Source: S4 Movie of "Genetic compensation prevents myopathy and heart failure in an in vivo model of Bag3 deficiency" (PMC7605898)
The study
The authors make a zebrafish line with a CRISPR/Cas9 19-nucleotide deletion in bag3, which encodes a co-chaperone linked to human heart and skeletal muscle disease. They compare this mutation with morpholino knockdown of bag3, assessing heart and skeletal muscle structure and function in embryos.

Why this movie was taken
It is part of a test of whether the effects of the bag3 morpholino are specific. Homozygous bag3-/- embryos were injected at the one-cell stage with the morpholino MO-bag3, which targets the exon 2 splice donor site of bag3. In the touch-evoked assay, embryos at 72 hours post fertilization are touched with a needle tip. An immediate, straightforward flight is scored as adequate; no movement, or a delayed or incomplete response, as inadequate. Single transmitted-light view of several embryos; no fluorescent marker. The large dark, blurred object is taken to be the needle. The paper says such movies last 10–30 s; the frame interval is not given, and no clock or scale bar is visible in the frames supplied.

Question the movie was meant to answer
How, if at all, do these embryos respond when touched with the needle?

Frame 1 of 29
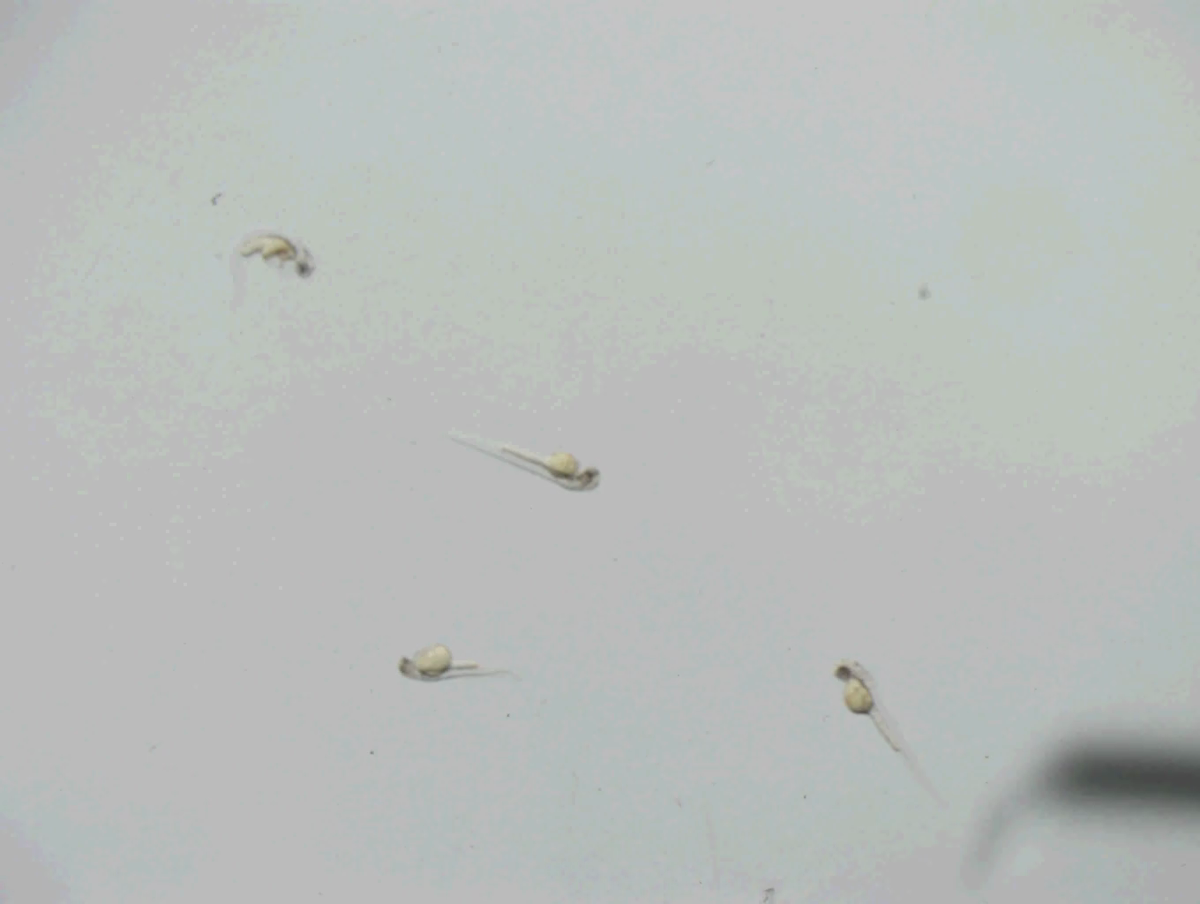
Four 72-hpf zebrafish embryos rest in the dish, each carrying the circuit this test probes. In zebrafish generally, touch to the tail excites mechanosensory neurons (Rohon-Beard cells, with dorsal root ganglion neurons joining around this age), while head touch acts through trigeminal neurons. These drive hindbrain reticulospinal cells, including the Mauthner cells, and spinal circuits. Motor neurons then contract trunk muscle on one side for a fast bend, followed by alternating contractions that propel the fish away.

Bag3 works with Hsp70-family chaperones to clear damaged proteins near the sarcomere's Z-disc, so its loss could weaken the muscle at the end of this chain. These embryos already carry the bag3 deletion on both alleles. If MO-bag3 acts only by blocking bag3 splicing, it should add little; a failed escape would suggest off-target harm, or residual function left by the mutation.

For now the system is at rest before stimulation. Three embryos lie on their sides with fairly straight trunks, full yolks and thin yolk extensions, while the fourth is bent with a misshapen yolk, so it may be malformed. The out-of-focus needle is near the tail of the closest embryo, without evident contact. A single frame cannot reveal muscle strength.

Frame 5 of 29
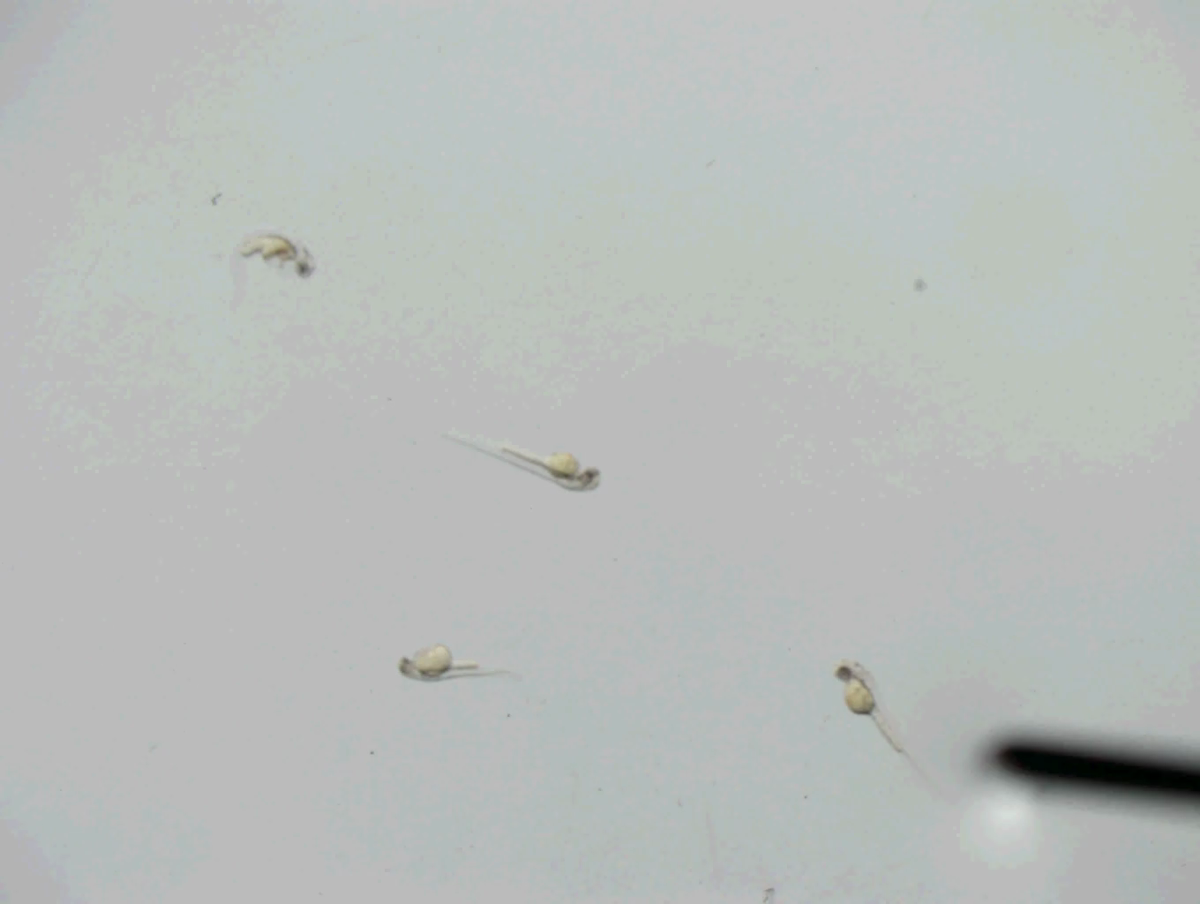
The escape circuit stays silent over this interval, probably because it has not yet been triggered. The needle withdraws and comes back down toward the tail of the nearest embryo, but its tip still appears to stop short of the skin. The bright patch beside it in the latest frame probably means the needle is just meeting the water surface, where the curved meniscus bends the light. The touch-sensitive endings in the tail skin have therefore probably not been deformed, and this stillness should not be scored as a failed response.

All four embryos hold their posture and position, with no trunk bend or swimming. That says little about muscle: in zebrafish generally, early spontaneous coiling has faded by 72 hpf, and fish often rest between infrequent swims. Any ripple from the needle evokes no visible startle either, but lateral-line and startle responses to water movement are still maturing at this age.

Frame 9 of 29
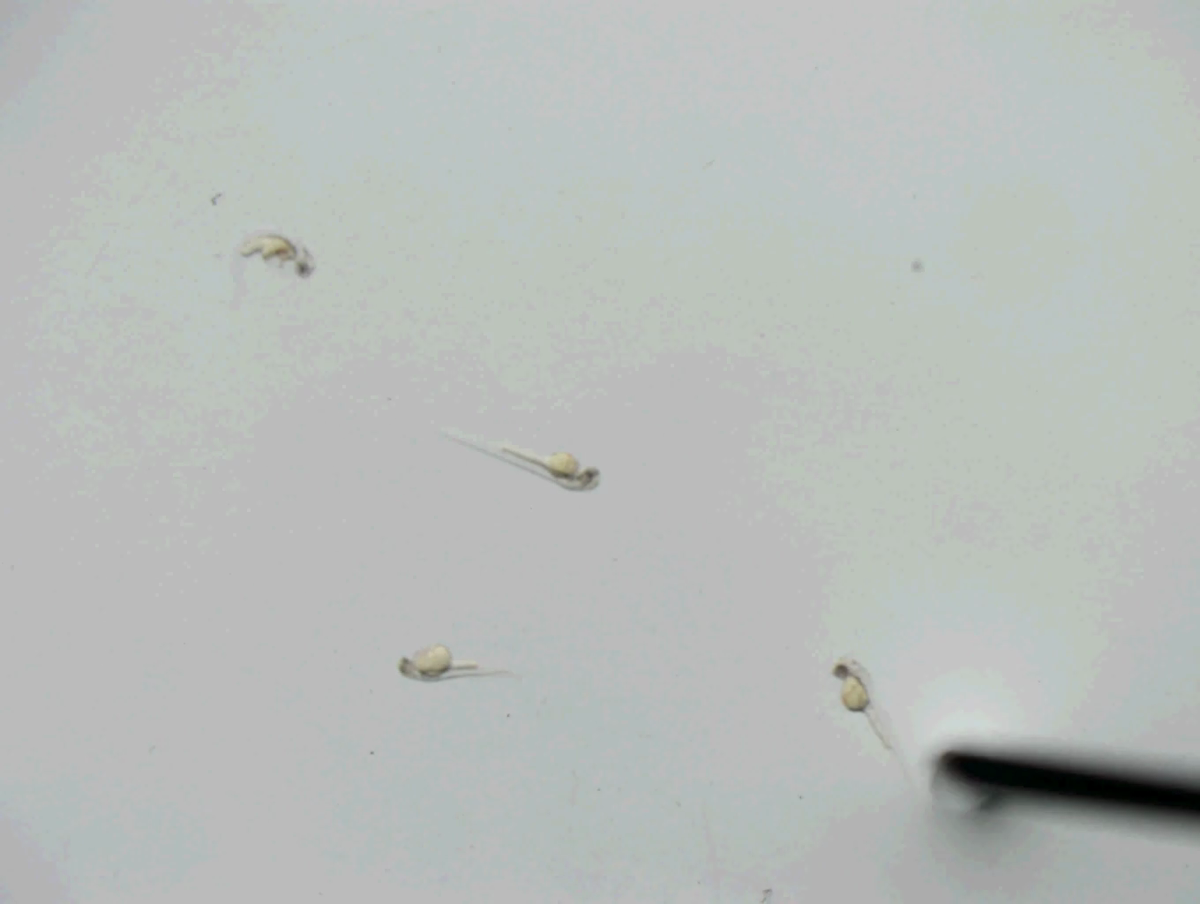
The nearest embryo still produces no escape as the needle enters the water close beside its tail. Its trunk and tail stay straight. The body seems to swing slightly away, by about 2% of its length at the head and about 5% near the end of the yolk extension, but specks lying still on the dish around it shift by a similar small amount. The apparent swing is therefore mostly light bent by the curved water surface around the needle, strongest closest to it, and reports neither muscle contraction nor a push. A real escape would begin with a strong one-sided bend of the trunk.

The tail tip now lies at the edge of that curved surface, so skin contact is possible but not shown. If the needle is touching, the failure could lie in sensory endings, hindbrain or spinal circuits, motor neurons or muscle, and stillness alone cannot separate these. A very brief twitch could fall between frames, but a completed flight would have left the embryo elsewhere. The other three, untouched, keep their posture.

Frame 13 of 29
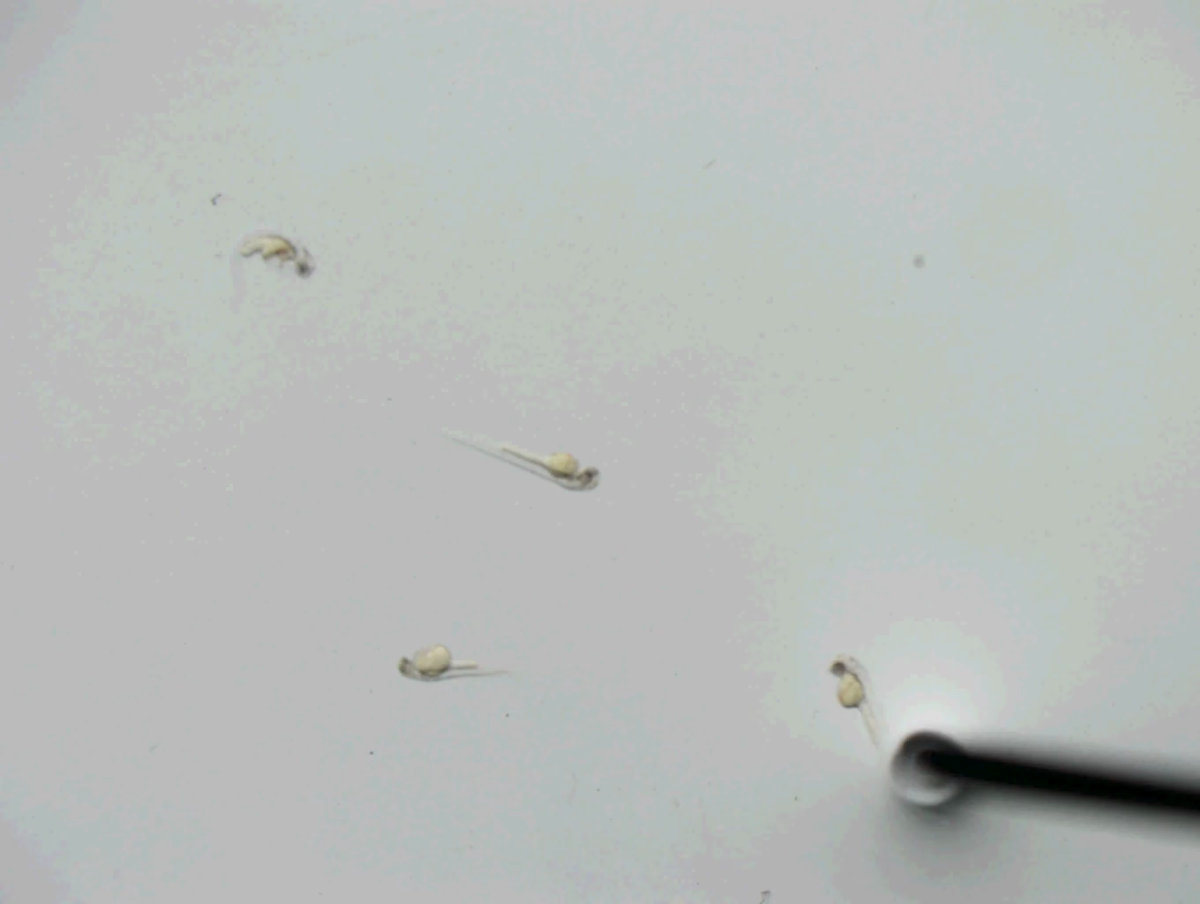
The nearest embryo still launches no escape, although the needle pushes further into the water and comes closer to its tail. The trunk stays straight, with no one-sided bend and no tail beat. As a ring of curved water surface forms around the needle, the image of the tail jumps a little further away and the head much less, and then the embryo holds still while the tip keeps creeping toward it. Specks fixed on the dish jump at the same moment and in the same direction, less where they lie further off, so this shift is mainly refraction and does not show that the fish moved or was nudged.

The tail end is hidden beside the needle, so touch is possible but unproven. If the skin is being pressed, this persistent stillness would count as delayed or absent, but would not show whether sensation, neural drive or contraction has failed. The other three embryos, still untouched, remain at rest.

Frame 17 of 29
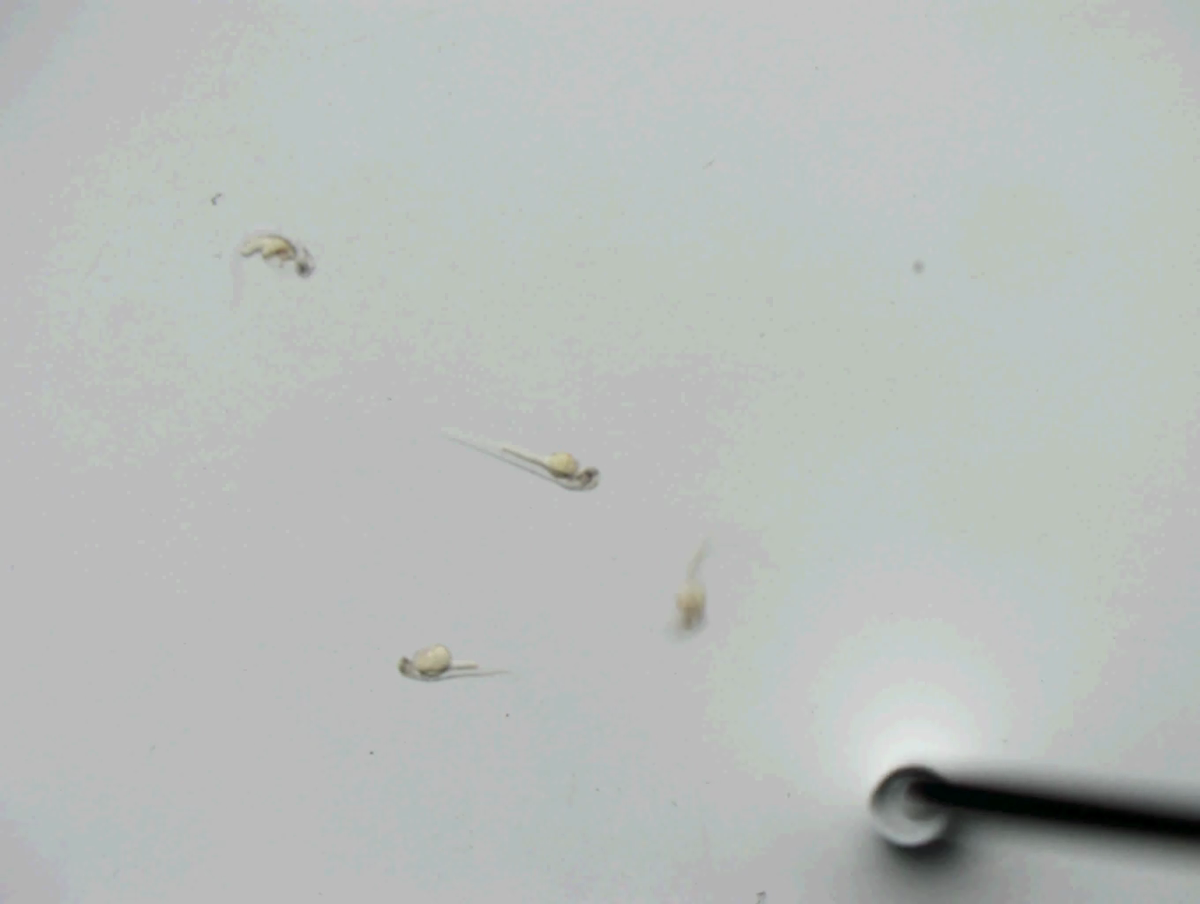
The nearest embryo now escapes, so in this fish the chain from touch-sensitive skin through hindbrain and spinal circuits to trunk muscle works. Just beforehand the ring of curved water around the needle collapses, and the tail, no longer displaced optically, is seen running right up to the needle. In the following frame the ring is back and the embryo is already under way, so a touch in this short interval is the likely trigger, although the contact itself is not seen.

The fish covers about half a body length in the first step and about 1.7 body lengths in three, head first, while the needle stays behind, which passive pushing would not explain. Its path curves strongly: the body swings from pointing away from the needle through roughly 130 degrees, with the tail angled to the trunk midway, suggesting stronger contraction on one side. Individual tail beats are too fast to resolve, and the blur may also mean the fish has risen off the bottom.

The earlier stillness more likely reflected absent or subthreshold contact. The onset looks prompt relative to the probable touch, favouring an adequate score, although the turning path is not simply straight. This one response suggests that MO-bag3 has not abolished escape in a bag3-/- embryo. The other three stay still.

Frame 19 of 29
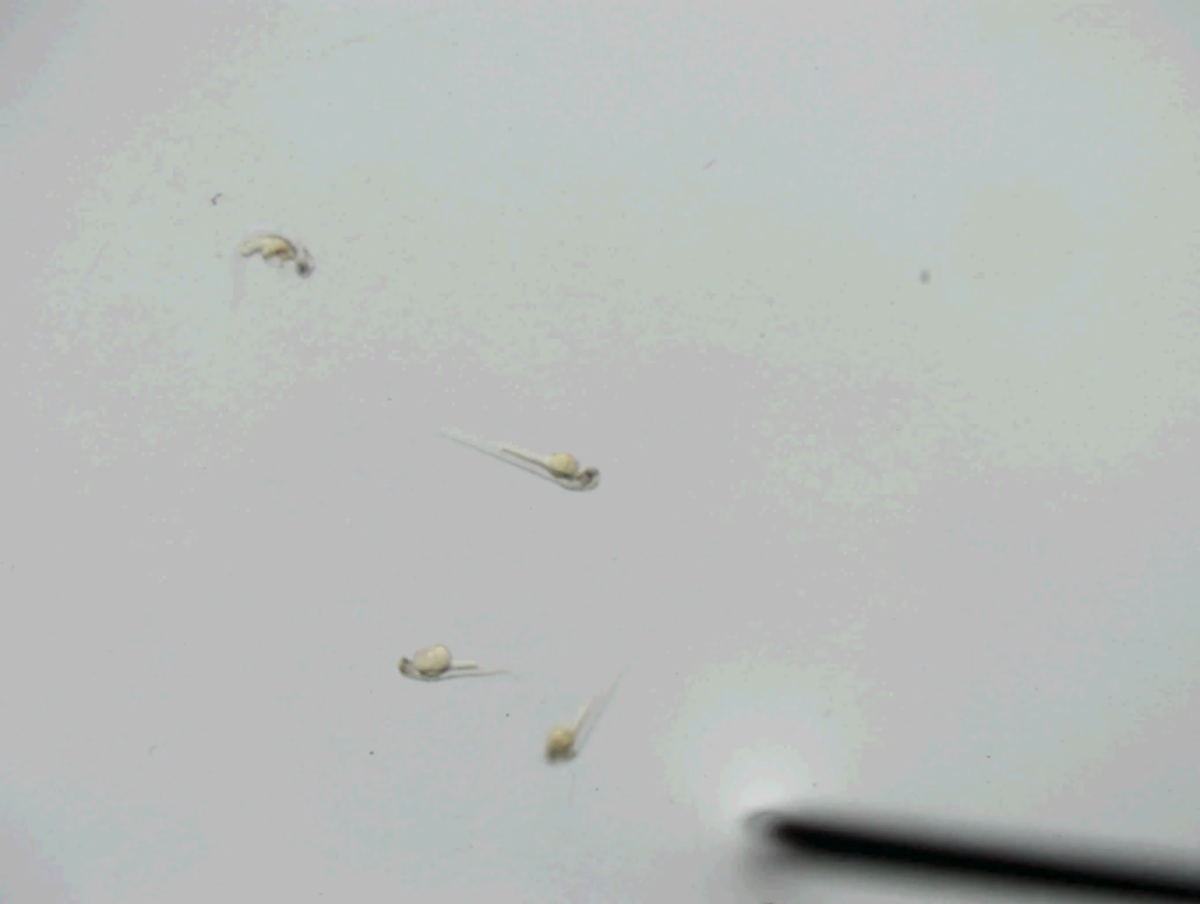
The escaping embryo keeps swimming without being touched again, so its spinal cord is now probably sustaining the rhythm itself. In zebrafish generally, the initial escape bend gives way to swimming, in which spinal circuits alternate left and right motor neuron firing and trunk muscle must contract and relax repeatedly.

The fish travels head first by about half a body length in each step, while the needle follows well behind. Its tail is sharply angled to the trunk midway, then nearly straight, as expected of an undulating tail sampled too sparsely to count beats. Its course still curves a little but far less than in the opening turn, which strengthens the case for an adequate response. The last step is slightly shorter and the yolk looks sharper, so the bout may be slowing or the fish settling toward the bottom.

Muscle in this injected bag3-/- embryo thus supports sustained propulsion, though without a control its strength cannot be judged. The other three stay still, even as the swimmer nears one.

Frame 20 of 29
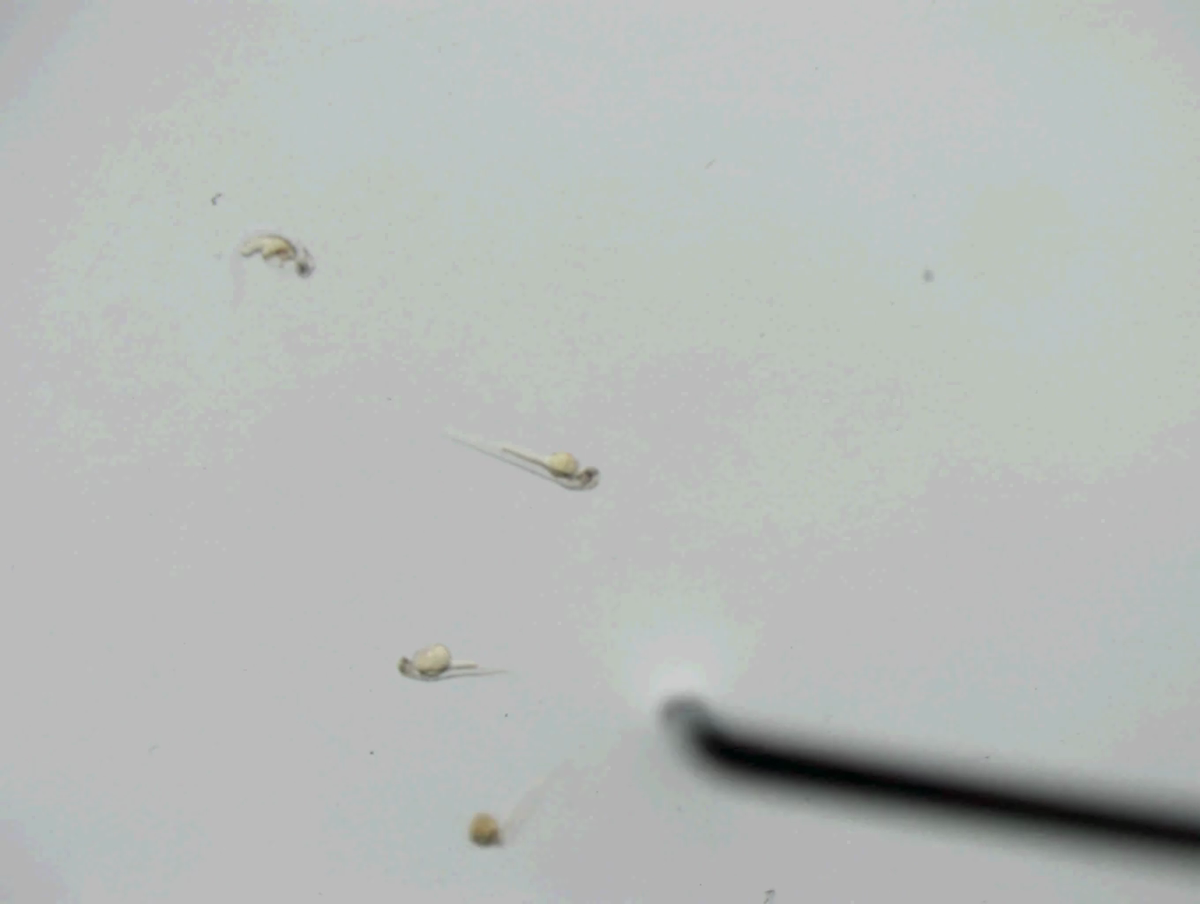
The escaping embryo is still propelling itself, so one probable touch has set off a bout that outlasts the stimulus, with trunk muscle contracting and relaxing through repeated cycles. That suits its age: in zebrafish at 2–3 days, swimming comes in long episodes lasting a few seconds (PMC7029186). It moves on by about two-thirds of a body length, its longest step so far, on nearly the same course, while the needle again stays well behind. A step this long weakens my suggestion that the bout was slowing or the fish settling. The tail is now only a faint streak trailing behind a rounded yolk, probably because it is beating quickly or the fish has tilted, though defocus could add to this. Tail-beat rate and bend angle therefore cannot be read.

Continued, fairly straight travel supports an adequate score for this injected bag3-/- embryo, and shows no early fatigue over this short run.

The other three do not move. The needle now comes nearer to two of them without touching either, so their stillness says nothing about their escape circuits or muscle.

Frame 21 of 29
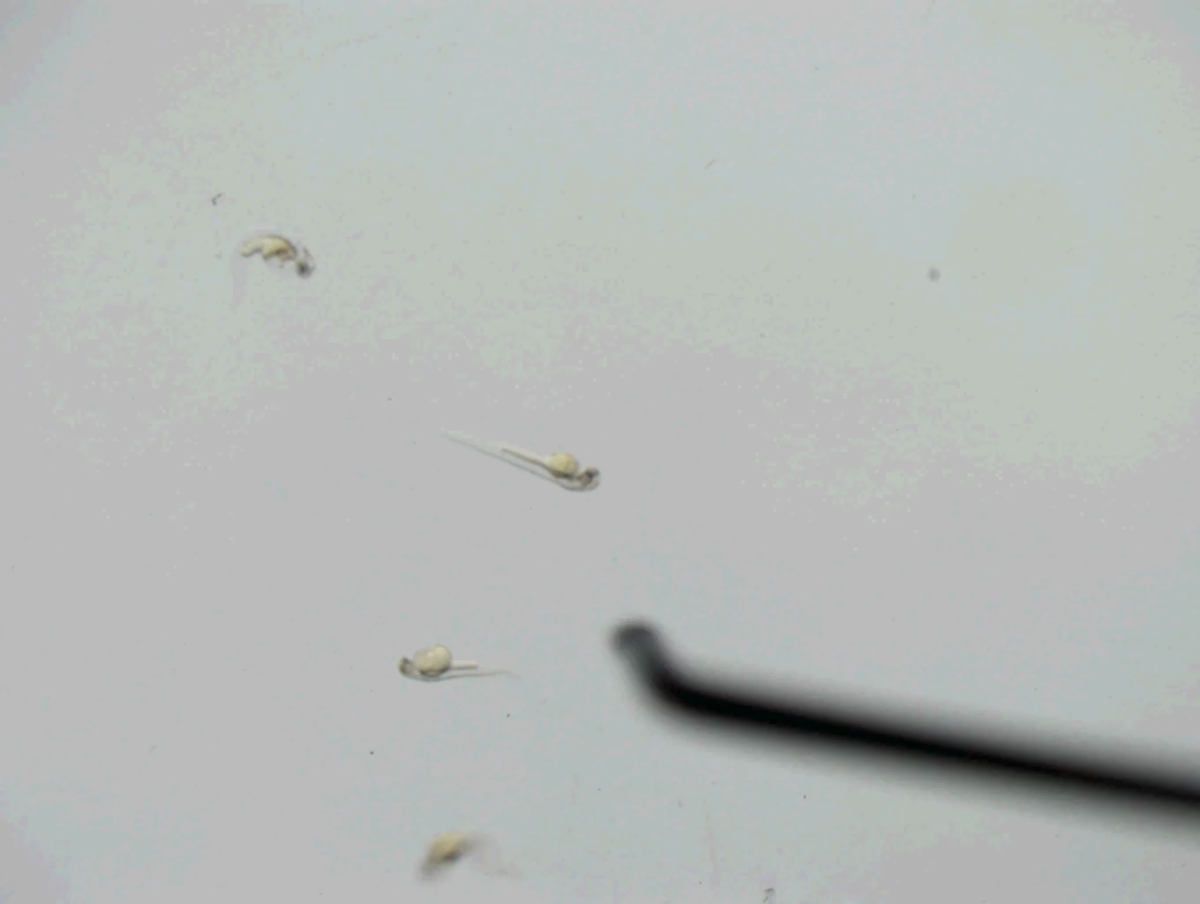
The escaping embryo is probably slowing, though its trunk muscle is still bending the body. It advances only about a quarter of a body length, against about two-thirds in the previous step, and veers moderately from its earlier course. The tail now arcs to one side behind the yolk and no longer trails straight, which suggests continued one-sided contraction, and the remaining blur fits ongoing movement or a fish off the focal plane. Spinal drive may be falling as the bout goes on, but a turn or vertical movement could also shorten the visible step, so slowing is not evidence of muscle fatigue.

The flight already achieved still favours an adequate score for this bag3-/- embryo.

The needle moves into the space between two of the resting embryos without touching either, and the bright patch at its tip has gone, so it has probably left the water. The three unstimulated fish stay at rest.

